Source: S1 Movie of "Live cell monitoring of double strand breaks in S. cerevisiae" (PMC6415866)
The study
The authors use fluorescently tagged proteins to follow DNA double-strand breaks in living budding yeast. Adding galactose switches on the HO endonuclease, which in this strain background cuts three sites, each on a different chromosome. They ask how several breaks are arranged in one nucleus and what influences this.

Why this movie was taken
It is one of three movies of strain DW546, which has the three cut sites but lacks the recombination protein Rad52 (rad52Δ). Ddc2-GFP (green) is a checkpoint protein that binds near broken DNA and does not need Rad52 to do so; it marks break sites. Filming was done by spinning-disk confocal microscopy 3 h after HO induction. Single panel; probably a maximum projection of z-planes 0.5 µm apart. The printed clock (read as min:s) runs from 00:00 to 09:30 over 20 frames, so about 30 s per frame. Scale bar 5 µm (green line).

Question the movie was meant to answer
In a cell without Rad52, how do the Ddc2-GFP-marked breaks behave over about ten minutes, in number, position and brightness?

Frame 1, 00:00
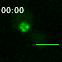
The nucleus of one budding yeast cell is carrying an active DNA damage response, with Ddc2-GFP gathered at several separate sites. HO endonuclease, induced for 3 h, can cut three chromosomes in this strain. From other work, nucleases then strip back the 5′ strands at each end, RPA coats the exposed single strands, and Ddc2 brings the checkpoint kinase Mec1 to that RPA, which holds the cell before anaphase. Rad52 would normally load Rad51 onto the RPA-coated DNA and start recombination, and it can also help hold breaks together in shared repair centres. Here it is missing, so the ends can be resected and sensed but not repaired by homologous recombination. The movie therefore tests whether breaks stay apart, meet or fuse without Rad52.

Unbound Ddc2 fills a nucleus about 2.4 µm across, while the cytoplasm is nearly dark. Against this pool, one strong focus lies near the nuclear edge, a second sits about 1 µm away, and a weaker third, with perhaps a faint fourth, is less certain. The breaks are thus probably not all clustered, and three would match the three cut sites, although projection can overlay foci at different depths. Unequal brightness may reflect different amounts of RPA-coated DNA, or two breaks sharing a focus.

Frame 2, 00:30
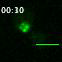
The breaks remain separate sites of checkpoint signalling, and the weakest candidates now look more real. The two sites noted as weak or doubtful stand out more clearly against the unbound Ddc2 pool and lie close to where they were, about 0.8 µm apart, so this nucleus probably holds four Ddc2 foci.

That is one more than the three cut sites. The two ends of one break may have come apart, since in other work Rad52, alongside the MRX complex, helps tether ends. Alternatively, sister copies cut after replication may have separated, or one focus may be unrelated damage. Ddc2 alone cannot tell these apart.

Of the two strongest foci, one barely moves (about 0.1 µm) and the other shifts about 0.25 µm toward it, so their spacing falls from about 1 to 0.8 µm without fusion, which fits local chromatin jiggling. The second focus now exceeds the first in brightness. Resection at roughly 4 kb per hour (PMC4538808) would expose only some 30 nucleotides in 30 s, so this more likely reflects motion in depth or noise than new Ddc2 loading.

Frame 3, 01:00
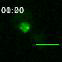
The breaks still look like separate checkpoint sites, but Ddc2 signal is now unevenly shared among them. One of the two strong foci has faded close to the unbound pool while the other remains compact and is clearly the brightest. Residual signal stays where the faded focus was, about 0.8 µm from its bright neighbour, which argues against fusion.

Repair is an unlikely cause of the fading, since homologous recombination is blocked without Rad52 and resected DNA should stay coated with RPA. The focus has more probably moved in depth, toward the edge of the imaged stack or between z-planes. The overlapping clock digits are two time stamps printed over each other, one advancing 10 s and one 30 s per frame, so they do not suggest mixed images. Partial Ddc2 release remains possible; a return of the focus at the same place would favour movement in depth, although rapid rebinding could look the same.

The bright focus and the lower weak one across the nucleus both shift about 0.2-0.25 µm in roughly the same direction, keeping about 1.2 µm apart, while the nuclear outline moves much less. This could be a slight turn or shared movement inside the nucleus rather than independent break movement. The count of four is now less secure, with three or four sites detectable.

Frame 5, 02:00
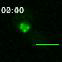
The breaks persist as separate checkpoint sites. The focus that had faded at 01:00 is bright again by 01:30, about 0.2 µm from its old position, and is still distinct at 02:00, now the brightest, while its former bright neighbour has dimmed. This return makes repair or lasting loss of Ddc2 unlikely. Sites moving in depth explain the swings better, although fast Ddc2 exchange on the RPA-coated DNA cannot be excluded. Brightness at a single time point is therefore a poor guide to resection length here.

These two breaks come to about 0.8 µm and are about 0.9 µm apart again at 02:00. They move within small territories, probably limited by chromosome tethering and crowding, and close approach does not lead to fusion.

On the opposite side, the lower weak site sinks into the pool at 01:30 but both weak sites are detected at 02:00. They are now about 0.5 µm apart, compared with about 0.8 µm at 00:30, and only a shallow dip in Ddc2 signal divides them. This pair has drawn closer without clearly joining. Four sites can be told apart at 02:00, the closer pair less securely because its spacing approaches what the microscope can separate.

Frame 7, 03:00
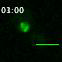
The nucleus shows four separate Ddc2-marked sites at 02:30, strengthening the count made at 02:00. On one side, two sites stay about 0.5 µm apart, as they were 30 s earlier, and are still just resolved, so they have not drawn any closer. The other two are about 1 µm apart.

By 03:00 each pair has blurred into a band, but this is not good evidence for fusion. The stronger pair forms a streak about 1 µm long that roughly spans both former positions, whereas a merged repair centre should collapse into one compact focus. The two sites have probably moved slightly closer or shifted in depth, and at this resolution, with the nucleus only about ten pixels wide, the gap between them is easily lost. A stretch of RPA- and Ddc2-coated DNA linking them is possible but would be surprising to appear within 30 s. The other pair has become a band strongest at its outer end, so its count is uncertain again. Separate foci reappearing would support transient closeness rather than stable clustering.

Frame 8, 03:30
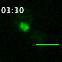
Neither pair of breaks has clearly collapsed into one site, but the closeness seen at 03:00 is not yet resolved. In the weaker pair, the inner site is now the brighter, and the outer one remains only as a shoulder about 0.5 µm away. Brightness has moved from one end of this pair to the other, which fits two neighbouring sites trading prominence, although one site moving inward cannot be excluded.

The stronger pair is also unsettled. Its even streak now has one broad focus, about 0.5 µm from the nuclear centre rather than at the edge, with a dimmer tail toward where the second focus lay, roughly 0.6-0.7 µm away. This uneven signal fits two neighbouring sites, one perhaps shifted in depth, better than one long Ddc2-coated filament, although partial overlap remains possible.

Four sites are therefore still the likeliest count, with only two distinct peaks and two shoulders visible. The brightness swings match earlier flicker, so they probably do not report new resection or repair. Without Rad52, the breaks apparently keep jostling locally, with no firm sign of joining so far.

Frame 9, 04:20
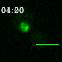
The two stronger breaks remain close neighbours, but this interval cannot show whether they have joined. At 04:00 Ddc2 along their side of the nucleus again forms a streak about 0.9 µm long, with the same orientation as at 03:00 and covering roughly the same territory as the bright focus and tail at 03:30. Its return after that uneven stage fits two sites jostling side by side better than progressive fusion, which should give one compact focus. Movement during the exposure or limited resolution could also smear nearby foci into a line. A Ddc2-coated strand remains possible: about 12 kb of resected DNA per end could in principle span this distance, though such DNA usually appears as a compact focus.

Across the nucleus, the inner weak site that brightened at 03:30 has dimmed. Two shallow maxima about 0.6 µm apart remain near the earlier positions, but they barely exceed the unbound Ddc2 pool, so the sites cannot be counted securely now. Given the earlier flicker, this is not evidence of repair or Ddc2 release.

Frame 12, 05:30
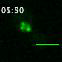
The Ddc2-marked breaks still occupy separate territories, and the weaker pair has clearly not joined. By 05:30 these two sites are distinct again, about 0.8 µm apart rather than the 0.5 µm seen at 02:30. They sharpen gradually from the faint signal of 04:00, so that dimming was not lasting loss of Ddc2, and their closeness was transient.

The stronger pair is harder to read. Its streak shortens by 04:30 into one bright patch nearer the upper site, the state that most resembles merging. By 05:00 two maxima lie about 0.5 µm apart with a slight dip between them, the lower brighter. By 05:30 a compact focus lies about 1.4 µm from the nearest weak site. This changing shape argues against a stable Ddc2-coated filament. A compact focus is what fusion would produce, but a dim shoulder about 0.5 µm along the edge suggests the second site is still there, probably shifted in depth.

The nuclear edge beside this focus also bulges or shifts outward by about 0.25 µm at 05:30, so part of the focus's 0.4 µm step is probably movement of the nucleus. Three foci are clear and a fourth is possible. Three would match the cut sites, but whether two have merged depends on whether the fourth reappears.

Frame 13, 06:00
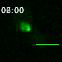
The strongest break site holds its place while Ddc2 signal strengthens beside it. The dim shoulder of 05:30 is now a brighter tail reaching about 0.6-0.7 µm along the nuclear edge, where the second site would lie. This supports two neighbouring breaks over a completed fusion, but no separate peak is resolved, so the fourth site remains likely rather than confirmed.

Across the nucleus, both weaker sites fade together almost into the unbound Ddc2 pool, leaving only faint signal near their former positions. Two unrepaired breaks are unlikely to lose their RPA-coated DNA at the same moment within 30 s. A shared cause fits better, such as a tilt or roll of the nucleus that moves that side in depth. The nuclear outline is also displaced by about 0.2 µm from its position at 05:00, which supports movement of the nucleus, though not a roll specifically. Coordinated Ddc2 release is possible, but both sites have recovered from similar dimming before.

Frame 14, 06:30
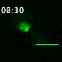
The return of both weak Ddc2 sites shows that these breaks did not permanently lose their checkpoint signal. They reappear together about 0.7 µm apart, close to the 0.8 µm seen at 05:30, the upper one still faint. Joint recovery after joint dimming supports a shared cause, such as a tilt or roll of the nucleus, although coordinated Ddc2 release and rebinding within a minute is not strictly excluded.

The nucleus moves back at the same time: its outline shifts by about 0.25 µm, undoing the displacement of 05:30-06:00. The strongest site shifts about 0.4 µm in the same direction, so more than half of its step is probably carried by the nucleus and only about 0.2 µm is its own. This timing links the weak sites' fading and return to nuclear movement. The strong site's tail still points toward where the second site would lie, but no separate peak is resolved. Three sites are clear and the fourth remains likely, with no convincing sign that any have merged.

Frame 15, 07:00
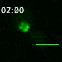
The breaks are again four separate Ddc2-marked sites, resolved together most clearly since 02:30. The strong streak has separated into two foci of nearly equal brightness about 0.6 µm apart, one at each end of where it lay, with a clear dip between them. The blurred stages were therefore probably two neighbouring breaks, or two ends of one break, rather than a completed fusion or a stable Ddc2-coated filament. Brief contact followed by separation cannot be excluded.

The site that was strongest at 06:30 moves only about 0.1 µm and dims slightly, while the former tail sharpens into the second focus. Brightness has thus evened out between two nearly fixed sites. Movement in depth could do this without Ddc2 loading or release.

Across the nucleus, the weaker pair remains about 0.7 µm apart, its upper member faint. Without Rad52, these sites still show close approach without lasting clustering.

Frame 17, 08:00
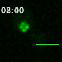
The breaks move further apart within the nucleus rather than gathering, and all four Ddc2-marked sites are distinct at 08:00. The stronger pair widens from about 0.6 to 0.9 µm, mainly because its lower member ends about 0.5 µm further along the nuclear edge while its neighbour moves only about 0.1 µm. Halfway through, a streak still reaches this member's old position while weak signal already lies near the new one. That fits a break changing place within its confined territory, and argues against lasting fusion. The other three sites and the nuclear outline move 0.2 µm or less, so nuclear motion cannot explain this step. Brightness shifting to a previously unresolved fifth site is also possible.

In the weaker pair, the upper site brightens as the other almost fades, then both are visible, about 0.8 µm apart. These opposite swings show that one shared cause cannot explain all of the pair's flicker; separate movements in depth or local Ddc2 exchange may contribute. Four sites persist, one more than the cut sites, with no sustained loss of checkpoint signal.

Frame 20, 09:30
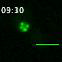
The nucleus ends the movie with four separate Ddc2-marked sites, and its breaks appear to turn together rather than wander independently. Positions change by only about 0.15 µm or less until 09:00. By 09:30 each site has shifted counterclockwise around the nucleus, by about 0.15-0.3 µm for the three that can be followed through this step. The stronger pair ends about 0.9 µm apart and the weaker about 0.7 µm, both slightly closer. A turn of about 15-20° fits all the positions to within about 0.1 µm, while the nuclear outline barely shifts, so the nucleus or its chromatin probably rotated in place. Some displacements I earlier treated as local jiggling may therefore have been whole-nucleus motion.

The lower member of the weaker pair nearly vanishes at 09:00 and returns by 09:30, again flicker rather than repair.

Across the movie, the breaks remain sensed and show no lasting fusion or loss. Persistent separation is what failed clustering without Rad52 would look like, but breaks in yeast are also reported to coalesce and dissociate independently of Rad52 (PMC7924958), so showing that Rad52 is needed requires comparison with Rad52-containing cells. The fourth site's origin remains unresolved: separated ends, sister copies and unrelated damage would all look alike here.

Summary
HO endonuclease cuts three chromosomes in this strain. From other work, nucleases then resect the ends, RPA coats the exposed strands, and Ddc2 brings Mec1 kinase there to signal arrest. Without Rad52, homologous recombination is blocked, so the damage should stay marked. This nucleus began with two clear Ddc2 foci and two weaker ones (00:00) and showed four separate sites at 02:00-02:30, 07:00, 08:00-08:30 and 09:30. In between, neighbouring sites blurred into bands or streaks (03:00, 04:00, 06:00-06:30), then separated again, so no fusion lasted. Sites dimmed and recovered within 30 s to about a minute or two, for example at 01:00-01:30 and 06:00-06:30. That is too fast for resection or repair; movement in depth probably explains most of it. The joint fading of the weaker pair at 06:00 coincided with a nuclear displacement of about 0.2 µm that reversed by 06:30. Most break displacements were a few tenths of a micrometre, within local territories, and a collective turn appeared by 09:30. The nucleus stayed undivided, consistent with checkpoint arrest, although ten minutes cannot demonstrate arrest.

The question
Partly answered. In this cell, the Ddc2-marked sites persist and stay mostly separate, with neighbours about 0.5-1.1 µm apart. They move locally, approach and part again, without lasting clustering. Brightness fluctuates with no clear trend, so I saw no sustained loss of signalling. Counts during the streaks are unreliable, and projection hides depth, so brief contacts could be missed. Two clocks are printed over each other, 30 s and 10 s per frame; the sister rad52Δ movies use 30 s, which I follow, but if the other were right every rate here would be three times faster. The two sister movies also show several separate foci, at least three or four, whereas three movies of VE290, a three-break strain with no rad52 deletion listed, show only one or two. That direction fits Rad52 helping breaks cluster, but these are a few chosen cells of another strain. Other work reports both that Rad52 droplets fuse break sites (PMC7000754) and that breaks coalesce and dissociate independently of Rad52 (PMC7924958).

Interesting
Four sites appear for three cut sites. Separated ends of one break, separated sister copies or unrelated damage could explain this. I am fairly sure of the count because four sites recur at similar places, although the weaker two are individually doubtful in many frames, and this cell has a stronger diffuse nuclear signal than its sister movies. Operator arrays flanking each cut, compared in G1- and G2-arrested cells and in uncut controls, would distinguish the causes.

The sites form a ring, mostly 0.5-0.8 µm from the centre of a nucleus about 1.1 µm in radius, off-centre but not at its outline. Projection and blur prevent a claim that they touch the envelope. Persistent breaks can bind nuclear pores or Mps3, but the Mps3 route is reported to depend on Rad51 and Rad52 (PMC5113167), so pores or simple crowding are better candidates here. Three-dimensional imaging with a pore marker, and a Nup84 mutant, would test it.

All four sites turn roughly 15-20° together by 09:30. Cytoskeletal forces may rotate the nucleus, inflating apparent break mobility. Confidence is low to moderate, since one rotation fits all four positions but it is a single step. Tracking breaks alongside spindle pole and undamaged-locus markers, with and without nocodazole or latrunculin, would separate whole-nucleus from local motion.

